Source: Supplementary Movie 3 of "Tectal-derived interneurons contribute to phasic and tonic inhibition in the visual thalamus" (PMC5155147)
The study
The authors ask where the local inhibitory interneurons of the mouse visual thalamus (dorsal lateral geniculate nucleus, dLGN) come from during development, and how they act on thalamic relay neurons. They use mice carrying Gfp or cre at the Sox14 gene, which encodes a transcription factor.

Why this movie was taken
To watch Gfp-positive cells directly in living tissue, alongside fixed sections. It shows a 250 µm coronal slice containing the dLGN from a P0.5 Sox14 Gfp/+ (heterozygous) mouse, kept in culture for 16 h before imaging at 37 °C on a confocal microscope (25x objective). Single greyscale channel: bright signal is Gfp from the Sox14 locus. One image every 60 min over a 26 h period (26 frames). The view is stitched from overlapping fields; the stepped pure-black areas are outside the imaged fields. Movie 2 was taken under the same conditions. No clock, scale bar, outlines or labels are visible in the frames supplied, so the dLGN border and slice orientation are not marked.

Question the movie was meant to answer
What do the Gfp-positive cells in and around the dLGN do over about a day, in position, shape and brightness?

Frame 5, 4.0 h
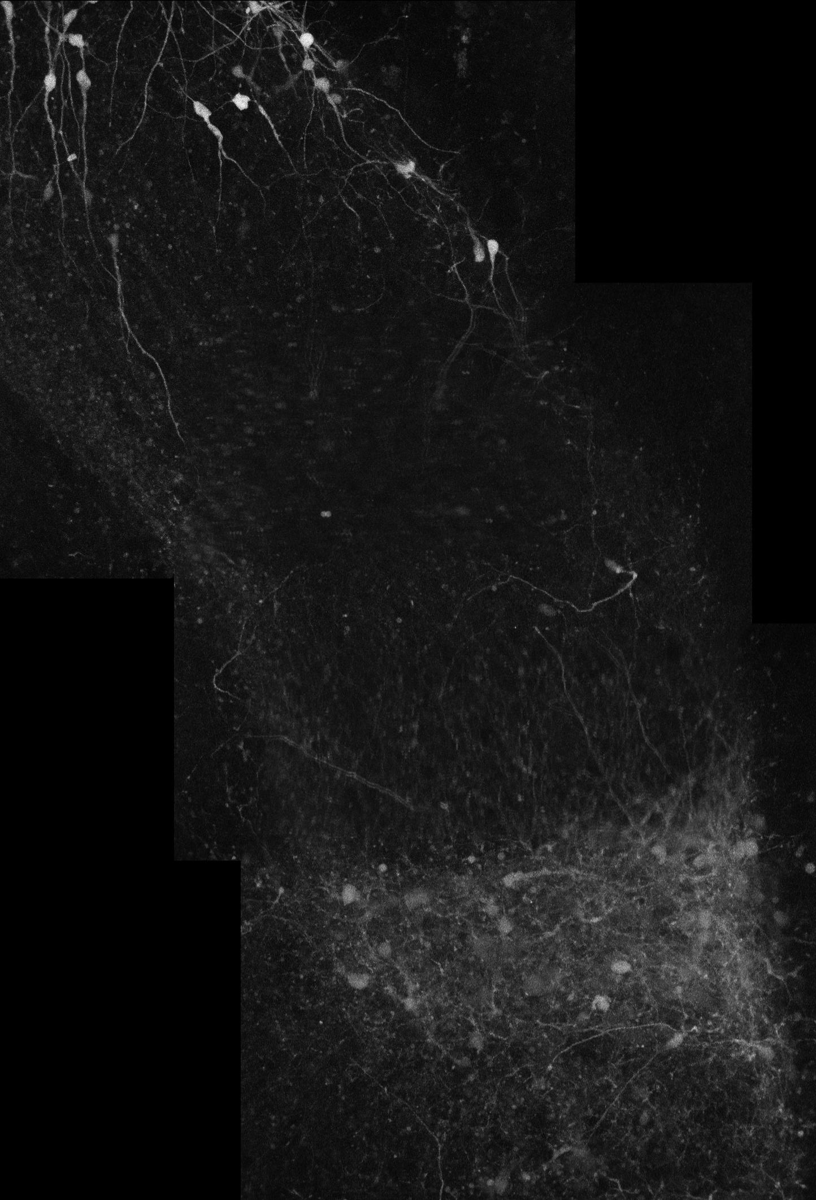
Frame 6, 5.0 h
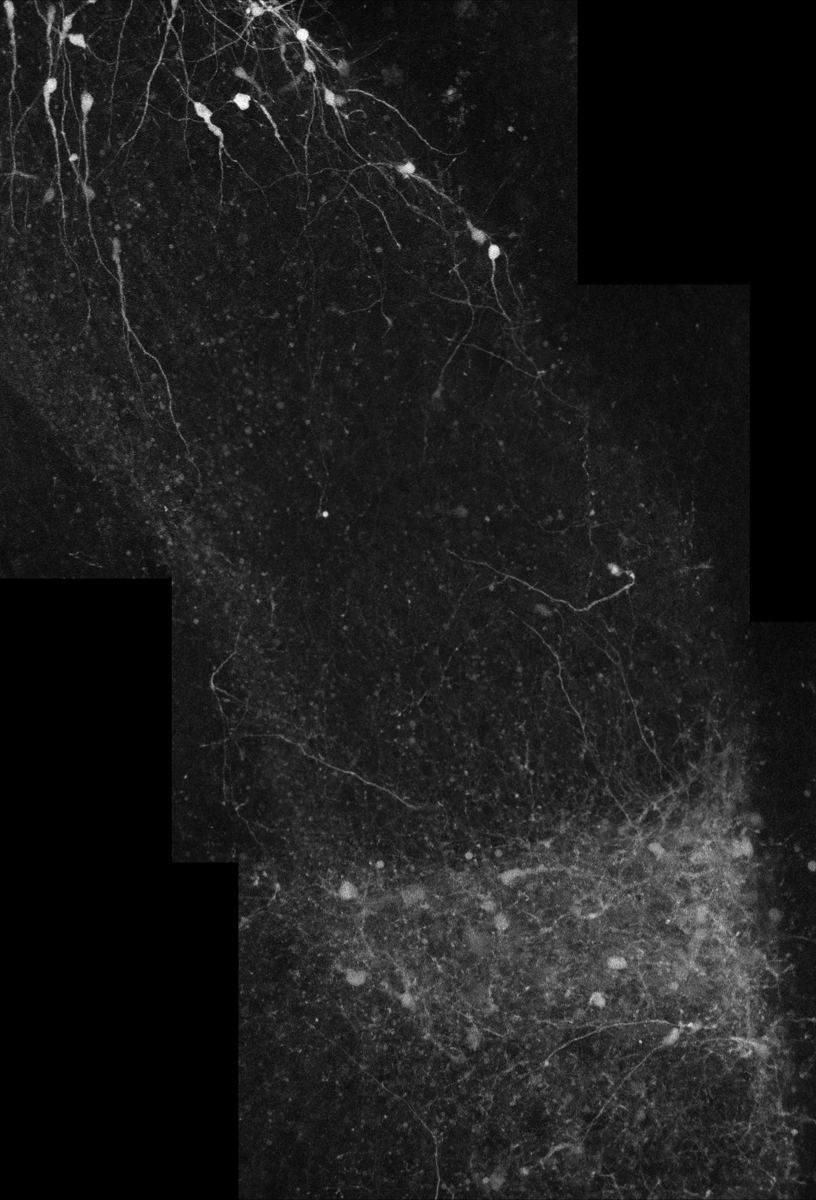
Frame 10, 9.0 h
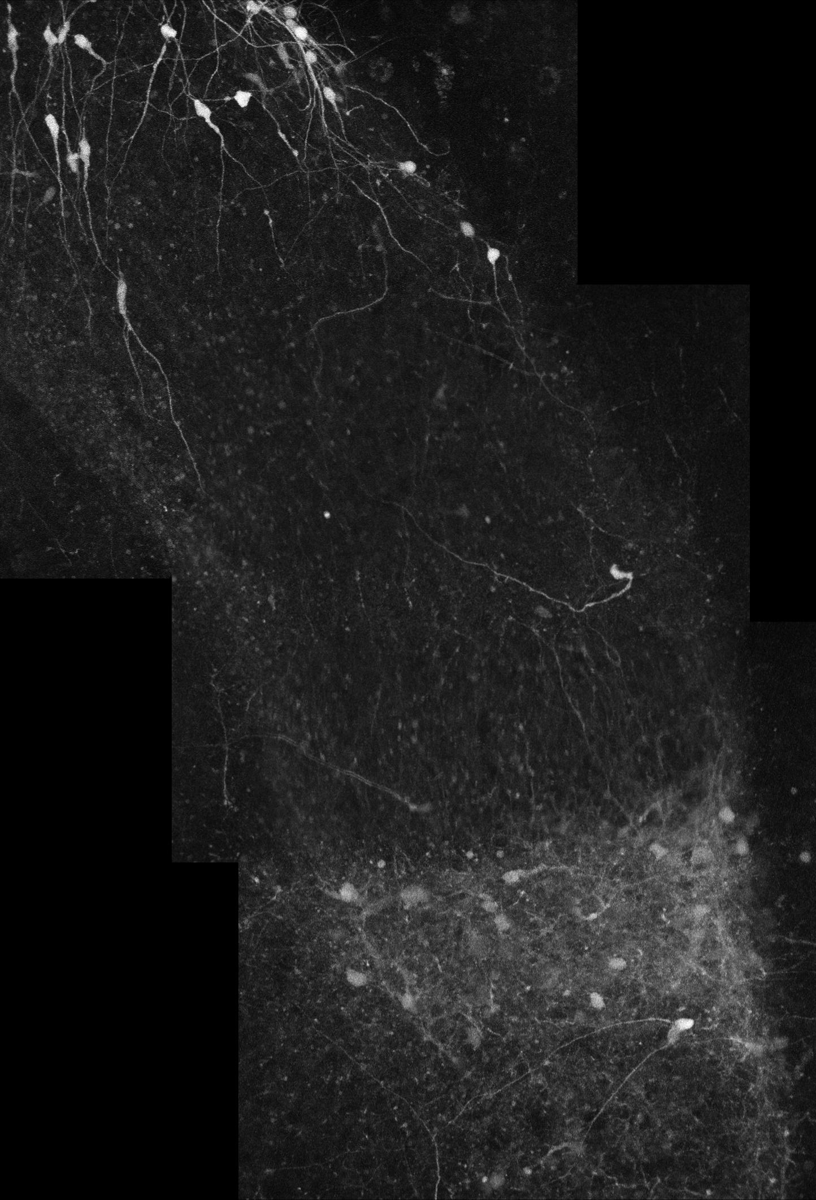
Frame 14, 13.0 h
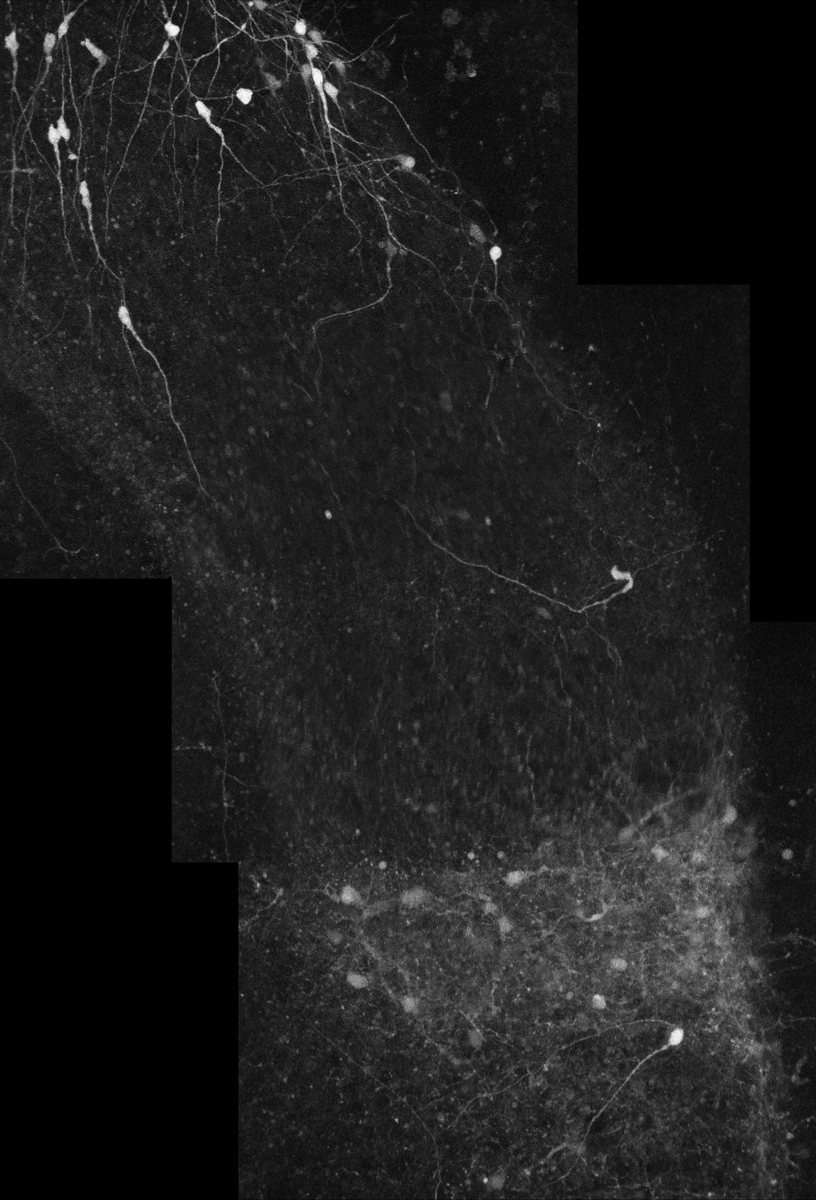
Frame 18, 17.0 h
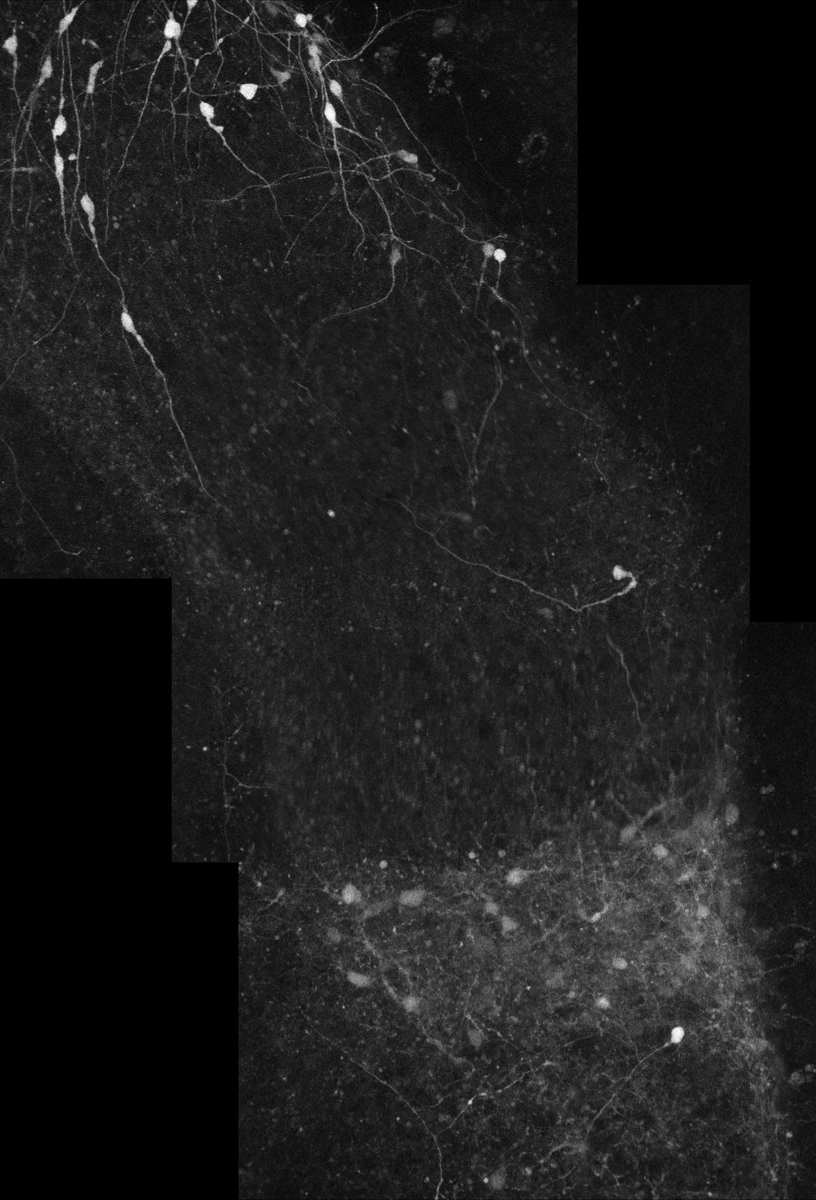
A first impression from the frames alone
A settled neuron loses its thick process over many hours, then its soma signal drops within an hour. Seen: the soma carries a long thick process along the band edge at 4-8 h, a shorter one by 9-12 h, and only a stub by about 18 h. The soma is still clear at 21 h and only a ghost at 22 h, while adjacent somata stay visible and no displaced soma appears. Established: Gfp is stable but cytosolic, so a sudden loss fits membrane rupture better than promoter shut-off. Inference: staged neurite withdrawal followed by cell death, either developmental elimination of Sox14 neurons or slow culture damage. The notes treat the final fade as isolated; the process loss before it makes focus drift less likely, though a slow tilt could mimic both.

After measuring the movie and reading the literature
Neuron's branch thins, then cell body vanishes
In a cultured slice of newborn mouse brain, one resident neuron's main branch slowly dimmed over about half a day and its cell body then lost its green signal within two to three hours without moving sideways, probably because it died in culture, though a shift out of the imaged depth cannot be excluded.

What cannot be settled comes first. There is no death dye, nuclear marker or depth stack, and the pixel test meant to separate a swelling soma from a defocused one was indecisive. Death is therefore an inference.

The event itself is real, in one cell. A resident neuron at the dLGN-facing edge of the presumed IGL carries a thick process. It is not there at the start but comes into view at 3-5 h, while the slice is still settling. Its near-soma contrast then falls from 42 at 5-9 h to 19 at 20-21 h. Whether it also shortens depends on the threshold, and the first reader's shortening by 9-12 h is not supported. The soma holds steady until 21 h, then drops to 32, 21 and nothing over three frames without moving sideways, its outline broadening from 210 to 359 px in the first hour.

General fading does not explain this: 16 bright features within 110 px keep 0.73-1.24 of their signal, against 0.35 here. Nor is the fade isolated. Five of 59 stable objects, this one included, vanish or dim strongly at about 20-25 h. In the same hours 0 of 56 objects appear, which a simple depth shift would be expected to cause, and 20 of 20 losses planted earlier in the movie were recovered.

Other measurements go against a wider claim. Two of the other four cells broaden but keep 77-86% of their integrated signal; two vanish without clear broadening. None was shown to lose a process first, and a process beside one of them stayed steady. Models of enlargement and of mild blur fit the target's ghost almost equally (0.278 and 0.292). Movie 2 gave no clear case, 0 of 1, by survey or by eye.

The likeliest reading is death in culture. Late clustering after 37 h or more in vitro and the broadened outline favour damage over programmed removal, and low activated caspase-3 in fixed P1 tissue leans the same way. A soma leaving the imaged depth keeps about one chance in five.

The source paper does not mention these losses; its figures of this experiment show migration. The sequence is known from slice cultures: dendritic retraction and swelling before quenching (PMC12034461), and neurite degeneration with Gfp fading (PMC6494885). What is added is one hourly-sampled cell in another nucleus, and a caution that late IGL counts in this movie may be lowered.

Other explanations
1. Soma leaving the imaged depth, or local tilt: about 22%. For: early settling (5 gains at frames 3-9), blur fits almost as well as enlargement, and broadening with conserved signal in two other cells could be defocus. Against: 16 near neighbours steady; 0 of 56 late gains against 4 of 59 late losses; a synthetic strong blur (sigma 6) is clearly recognised as blur (residual 0.099 against 0.219-0.271), the real ghost is not (0.292 against 0.278).

2. Programmed developmental death: about 14%, within the 70% for death. For: right age (established knowledge). Against: broadening, no fragments seen, late clustering, low aCasp3 in fixed P1 heterozygous tissue. Snapshots would miss rare events.

3. Process belongs to another cell: about 15%, for the process only. It vanishes with the soma at frame 23.

4. Gene shut-off, about 2%: stable Gfp should not fall 43% in an hour.

5. Bleaching, saturation, duplicated frame or scaling, about 1%: neighbours unchanged; the global brightness step is at frame 6.

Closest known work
PMC12034461 (opened), nearest: in neonatal hippocampal slices after oxygen-glucose deprivation, a tracked neuron shows dendritic retraction and swelling before its fluorescence quenches; caspase is active in some quenched cells and not others. Same order of events; differs in deliberate injury, region, reporter and days between images.

PMC6494885 (opened): EGFP neurons in slice culture show neurite degeneration and contact retraction, one fading as membrane integrity appears lost; cites abrupt signal loss as marking rupture. Same reading; differs in weeks in culture and transfected hippocampal cells.

PMC3137607 (opened): propidium iodide shows damaged cells in neonatal slice cultures. Background only.

PMC8421388 (not opened, search result): genetically encoded death indicators.

PMC5155147 (source, opened): not reported.

Left as new: only hourly sampling of one Sox14-Gfp IGL neuron.

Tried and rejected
The first kymograph control ran across a neighbouring soma and was discarded. The two length measures disagree, so length is not relied on. My earlier argument that a sharp rim excludes defocus was tested and did not hold: enlargement and blur nearly tie, and a wide-window fit went against a disc. My earlier statement that two neighbours swell and leak is narrowed to 'broaden and dim', since they keep 77-86% of integrated signal. Survey hits rejected: 695,1029 is a bright mobile cell; 490,910 and 509,928 change shape or move; 702,849 is a dim object found only by the looser survey and not counted. Movie 2 hits (17, then 5) were mostly migrating cells; none was a clear stationary fade.

